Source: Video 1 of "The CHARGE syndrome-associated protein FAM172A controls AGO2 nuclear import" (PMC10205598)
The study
The authors work on FAM172A, a protein associated with CHARGE syndrome, and on the small RNA-binding protein AGO2, which is known to shuttle between cytosol and nucleus. They use cultured mouse and human cells to ask whether and how FAM172A bears on where AGO2 is found in the cell.

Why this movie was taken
It is one of a set of live recordings comparing versions of FAM172A and drug treatments; this one uses the wild-type (unmutated) version. Mouse Neuro2a (N2a) neuroblasts were transfected with AGO2 fused to the N-terminal half of Venus and FAM172A fused to the C-terminal half. Neither half fluoresces alone; green signal (BiFC) appears where the two halves come together, so it reports the AGO2–FAM172A complex. Cells received leptomycin B, an inhibitor of CRM1-dependent nuclear export, and were then followed by confocal microscopy for 5 h, one image every 20 min. Single green channel, one panel; no clock or scale bar is visible in the frames supplied.

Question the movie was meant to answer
How is the AGO2–FAM172A signal distributed within the cell, and does that distribution change over time when nuclear export is blocked?

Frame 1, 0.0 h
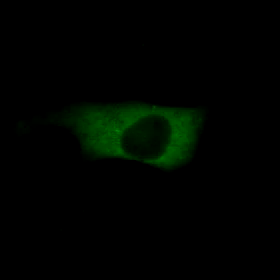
This N2a neuroblast carries AGO2 and FAM172A, each fused to half of Venus, so it fluoresces only where the two proteins have come close enough for the halves to fold together. AGO2 is best known for holding small RNAs and silencing matching mRNAs in the cytosol, but it also enters the nucleus. The joined pair, roughly 170 kDa with its tags, should be too large to diffuse freely through nuclear pores, so its location should depend on import and export. CRM1 carries proteins with export signals outward with RanGTP, and leptomycin B blocks it by modifying its cargo-binding groove. If the complex normally enters and is sent back by CRM1, it should now build up in the nucleus.

At the start, the complex is overwhelmingly cytosolic: it fills the cell body, finely mottled, and extends weakly into a tapering process, while the nucleus stands out as a dark oval with only a faint haze, part of which may be out-of-focus cytoplasm. This could mean slow import, efficient export or cytosolic retention; one frame cannot separate them. Because Venus halves, once joined, rarely separate, the signal shows where complexes have ended up, not necessarily where they formed.

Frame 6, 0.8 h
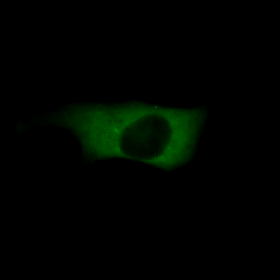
The AGO2–FAM172A complex stays cytosolic through the first 50 labelled minutes. The nucleoplasm holds at about 0.3 of the cytoplasmic brightness, and the cell's total signal changes by less than 1%. In other cells, leptomycin B traps rapidly shuttling CRM1 cargoes in the nucleus within tens of minutes. If the drug is already working here and the images really span 50 minutes, fast import balanced by fast CRM1 export becomes less likely, and slow import or cytosolic retention fits better, for instance with AGO2 held on mRNAs or by partner proteins. Yet the outline stays fixed and much of the fine cytoplasmic texture is preserved, unusual beside an N2a cell in a companion movie that changes shape or position at every new image. The opening images may therefore lie closer together in time than labelled, so this stability says little about import rate.

The cytoplasmic mottling softens slightly, with the small dark pockets, probably organelles that exclude the complex, becoming less distinct; organelle movement or slight focus drift could explain this. A small bright spot beside the nucleus persists throughout and may be a local cluster of complexes, but without a second marker it cannot be called a P-body.

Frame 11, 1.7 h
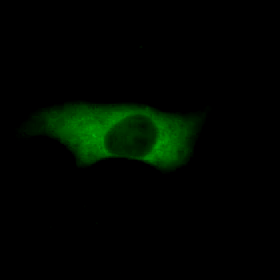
The AGO2–FAM172A complex remains mainly cytosolic at 1.7 h, with no convincing shift into the nucleus. From 0.8 to 1.5 h the cell is almost static; then, within one step, nucleus and cytoplasm both brighten about 1.7-fold. Because the nucleoplasm stays near a third of the cytoplasmic level, this is not selective nuclear trapping. The cell changes shape in the same step, and its nucleus shifts by roughly a quarter of its own length, so a change in acquisition alone is unlikely. An unmarked time gap, during which the cell moved and more complex formed or matured, probably explains much of the jump, with focus adding to it. In a companion movie of another treated cell, the signal climbs over successive images.

The nuclear haze is easier to see and contains darker patches, possibly nucleoli that exclude the complex. That hints that some complex really is inside the nucleus, though out-of-focus cytoplasm still contributes.

The remodelling widens the tapering process, which fills with labelled cytoplasm, and the nucleus moves toward it. Cytoskeletal forces probably drive this, but nothing here ties it to leptomycin B.

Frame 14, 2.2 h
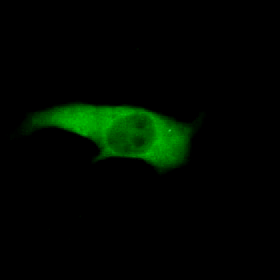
The AGO2–FAM172A complex is now building up inside the nucleus, although it is still more concentrated in the cytosol. Over about half an hour, in two successive steps, the nucleoplasm roughly doubles in brightness while the cytoplasm gains about 30–40%, so the nuclear level climbs from about a third to about 0.6 of the cytoplasmic one. Two rounded areas, probably nucleoli, stay dark as the nucleoplasm around them fills. Out-of-focus cytoplasm would veil them rather than sharpen them, which strengthens the earlier hint of real nuclear complex.

A gain over tens of minutes fits active import with CRM1 export blocked, while much of the pool stays held in the cytosol. Complexes could also be forming in the nucleus from separately imported halves, and without an untreated cell the rise cannot be pinned on leptomycin B.

The cell also narrows: its lower lobe pulls in, leaving a thin spike, probably a retraction fibre still attached to the substrate. The thicker, more compact cell body may explain part of the cytoplasmic brightening.

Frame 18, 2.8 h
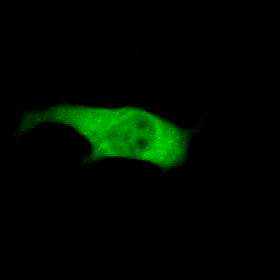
The AGO2–FAM172A complex keeps accumulating in the nucleus, and the nucleoplasm now stands at about 0.7–0.8 of the cytoplasm in brightness. It brightens over both steps, proportionally more than the cytoplasm. The nuclear edge fades but can still be followed, most easily on the side away from the main process, while the two probable nucleoli remain dark, well-defined holes. That pattern strengthens the case for complex within the nucleoplasm, and suggests that the complex is poorly admitted to nucleoli or not retained there.

The continuing rise fits import with little return through CRM1. Yet the cytoplasm does not dim; it brightens too, and the signal summed over the cell rises by about a tenth, so this is not a simple transfer from a fixed pool. New complexes may be forming and Venus maturing, or the cell may be thickening.

The spike beside the nucleus nearly disappears, then a broader labelled protrusion extends there, so renewed protrusion now seems likelier than a passive retraction fibre. A small spot in the cytoplasm opposite the main process, visible at 2.2 and 2.5 h, is not seen at 2.8 h; it may have dispersed or left focus.

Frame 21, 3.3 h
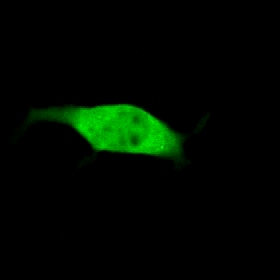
The nucleus continues to gain AGO2–FAM172A complex relative to the cytoplasm, but mainly in the first step. By 3.0 h the nucleoplasm reaches about 0.8–0.9 of its surroundings, and the nuclear edge is lost toward the process but still shows on the opposite side; by 3.3 h both compartments brighten together, with little further relative gain. One such step cannot show that the pools have reached a balance. The two probable nucleoli still exclude the complex, and fainter dark patches now emerge beside them, perhaps smaller nucleoli or the dense chromocentres typical of mouse nuclei.

The signal summed over the cell no longer rises, while the labelled area shrinks by about 17% as the process thins and dims and the edges draw in. Compaction can therefore account for much of the shared brightening, without a continuing increase in complex. The lower protrusion shrinks to a faint strand, so the renewed protrusion noted at 2.8 h was short-lived. One or more small bright spots appear in the cytoplasm opposite the process, possibly local clusters of complex, but unidentified without a marker.

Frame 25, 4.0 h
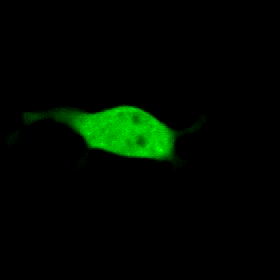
The AGO2–FAM172A complex is now about as concentrated in the nucleoplasm as in the cytoplasm. The 3.3 and 3.5 h frames repeat one image, so they give no evidence of a pause. By 3.7 h the remaining nuclear shadow has largely filled, at about 0.95 of the cytoplasm, and at 4.0 h the nucleus is recognisable mainly by its two probable nucleoli. These still exclude the complex, as do fainter patches beside them, which are therefore likely real subnuclear structures.

The nucleus has gained on the cytoplasm without clearly exceeding it. Continued import with little CRM1 return fits. The signal summed over the cell stays constant, so the cytosolic level need not be sustained by new complex: cytosolic binding and the shrinking of the cell outline could keep it high.

The cell body contracts rather than shifting as a whole: the end opposite the main process pulls in, leaving thin strands that are probably retraction fibres, while the process narrows and its faint tip reaches slightly farther. The small cytoplasmic spot gives way to a broader bright patch near the retracting end, perhaps clustered complex or simply thicker cytoplasm.

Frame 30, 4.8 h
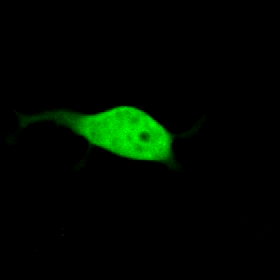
The AGO2–FAM172A complex has now passed parity: by 4.5 h the nucleoplasm is about 10–20% brighter than the cytoplasm, and it remains so at 4.8 h. The excess is already emerging at 4.2 h and is strongest against the cytoplasm near the main process, where the cell may also be thinner, but it shows on the opposite side too. The 4.5 and 4.7 h frames repeat one image and count as one observation. The cytoplasm dims by only a few per cent, so blocking export has not emptied it: much of the complex is probably retained there or replenished.

One probable nucleolus stays dark, while the other fades to a faint patch in the last step and new faint patches appear. Nuclear rotation or a focus shift explains this better than sudden entry of complex into that nucleolus.

The bright patch near the retracting end disperses, favouring locally thick cytoplasm or a transient cluster over a stable granule. A protrusion there swells and then shrinks, while the main process thins and its tip splays, so the cell keeps remodelling its edges.

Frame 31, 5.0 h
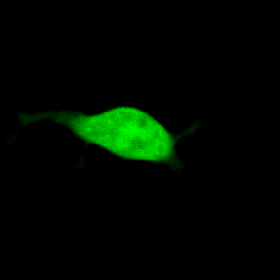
The AGO2–FAM172A complex ends the recording modestly enriched in the nucleus, at about 1.2–1.3 times the cytoplasmic level. The nucleoplasm forms a brighter central zone and exceeds the cytoplasm on both sides, not only toward the thinner main process. Over the last hour the nucleus has brightened by about 15% while the cytoplasm has dimmed slightly, as net transfer into the nucleus would predict. Greater cell thickness over the nucleus and changing focus could still contribute.

The sharply dark probable nucleolus is replaced by two softer dark patches, one on either side of the bright zone. Nuclear rotation or a focal shift again explains this better than complex entering nucleoli. A small bright spot near the base of the process may be a local cluster, but it is unidentified.

Over the recording, a mostly cytosolic complex has come to populate the nucleus over hours while a large cytosolic pool persists. That fits gradual import, or assembly inside the nucleus, with CRM1 export blocked; proving that export normally opposes it requires untreated cells.

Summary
AGO2 and FAM172A restore Venus fluorescence when they come together, so the signal tracks their complex, which should need active transport to cross nuclear pores. This N2a cell starts with the complex mostly cytosolic and the nucleoplasm at about 0.3 of the cytoplasmic brightness. It stays so through about 1.5 h; at 1.7 h both compartments brighten together, which is not selective nuclear trapping. The cell's stillness before that step and its sudden change of shape suggest that the early images lie closer together than labelled, followed by a gap. The nucleoplasm then gains on the cytoplasm, fastest between 1.7 and 2.2 h, while probable nucleoli stay dark. It reaches parity near 4.0 h and about 1.2–1.3 times the cytoplasm at 5.0 h.

The cytosol never empties and ends brighter than it began, though it dims by a few per cent in the last hour as the nucleus still gains. Import, or assembly inside the nucleus, with little return through CRM1 probably fills the nucleus. The signal summed over the cell rises until about 2.8 h and then levels off while the cell outline shrinks by a quarter, so new complex may feed the early rise and compaction much of the later brightening.

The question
The distribution clearly changes in this cell: the complex goes from cytosolic with a dim nucleus (0.0 h) to filling both compartments, with modest nuclear enrichment (5.0 h). The frames at 1.7, 2.8 and 4.0 h show the progression. Dark probable nucleoli within a filling nucleoplasm argue that the nuclear signal is not merely overlying cytoplasm.

A companion movie sharpens this. In a leptomycin-treated cell with NLS-mutated FAM172A, the cytosolic signal also rises several-fold, but the nucleus stays dark throughout. Accumulating BiFC signal alone therefore need not fill the nucleus, and FAM172A's import signal probably helps the complex in or lets it form there.

The movie answers the descriptive question clearly for one cell, but only partly shows what blocking export does. Without a cell lacking leptomycin B, the drug's effect cannot be separated from import that would have happened anyway. BiFC also does not show where AGO2 goes without FAM172A.

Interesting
1. The nucleus fills over hours and the cytosol stays bright. Cytosolic anchoring or limited import could set the pace. AGO2 lacks an obvious import sequence (PMC4911916), and in a companion movie FAM172A paired with itself is mainly nuclear from the start, so AGO2 may be what holds the mixed complex in the cytosol. The pattern is clear, the cause uncertain. Photobleaching the nucleus, with and without leptomycin B, would measure entry; cycloheximide would test the need for new protein.

2. Probable nucleoli exclude the complex, most sharply from 2.2 to 4.0 h, with fainter patches beside them. Nucleoli and perhaps chromocentres may lack binding sites or be too dense to enter. I am fairly confident of exclusion, less of identity. A fibrillarin marker and a DNA dye, imaged through depth, would settle this and the late softening.

3. The cell becomes compact and retracts as the nucleus fills. This could be drug stress, light damage or ordinary motility; a link to complex location is only a guess. Vehicle-treated and unilluminated controls, with a free fluorescent protein to correct for thickness, would test it.

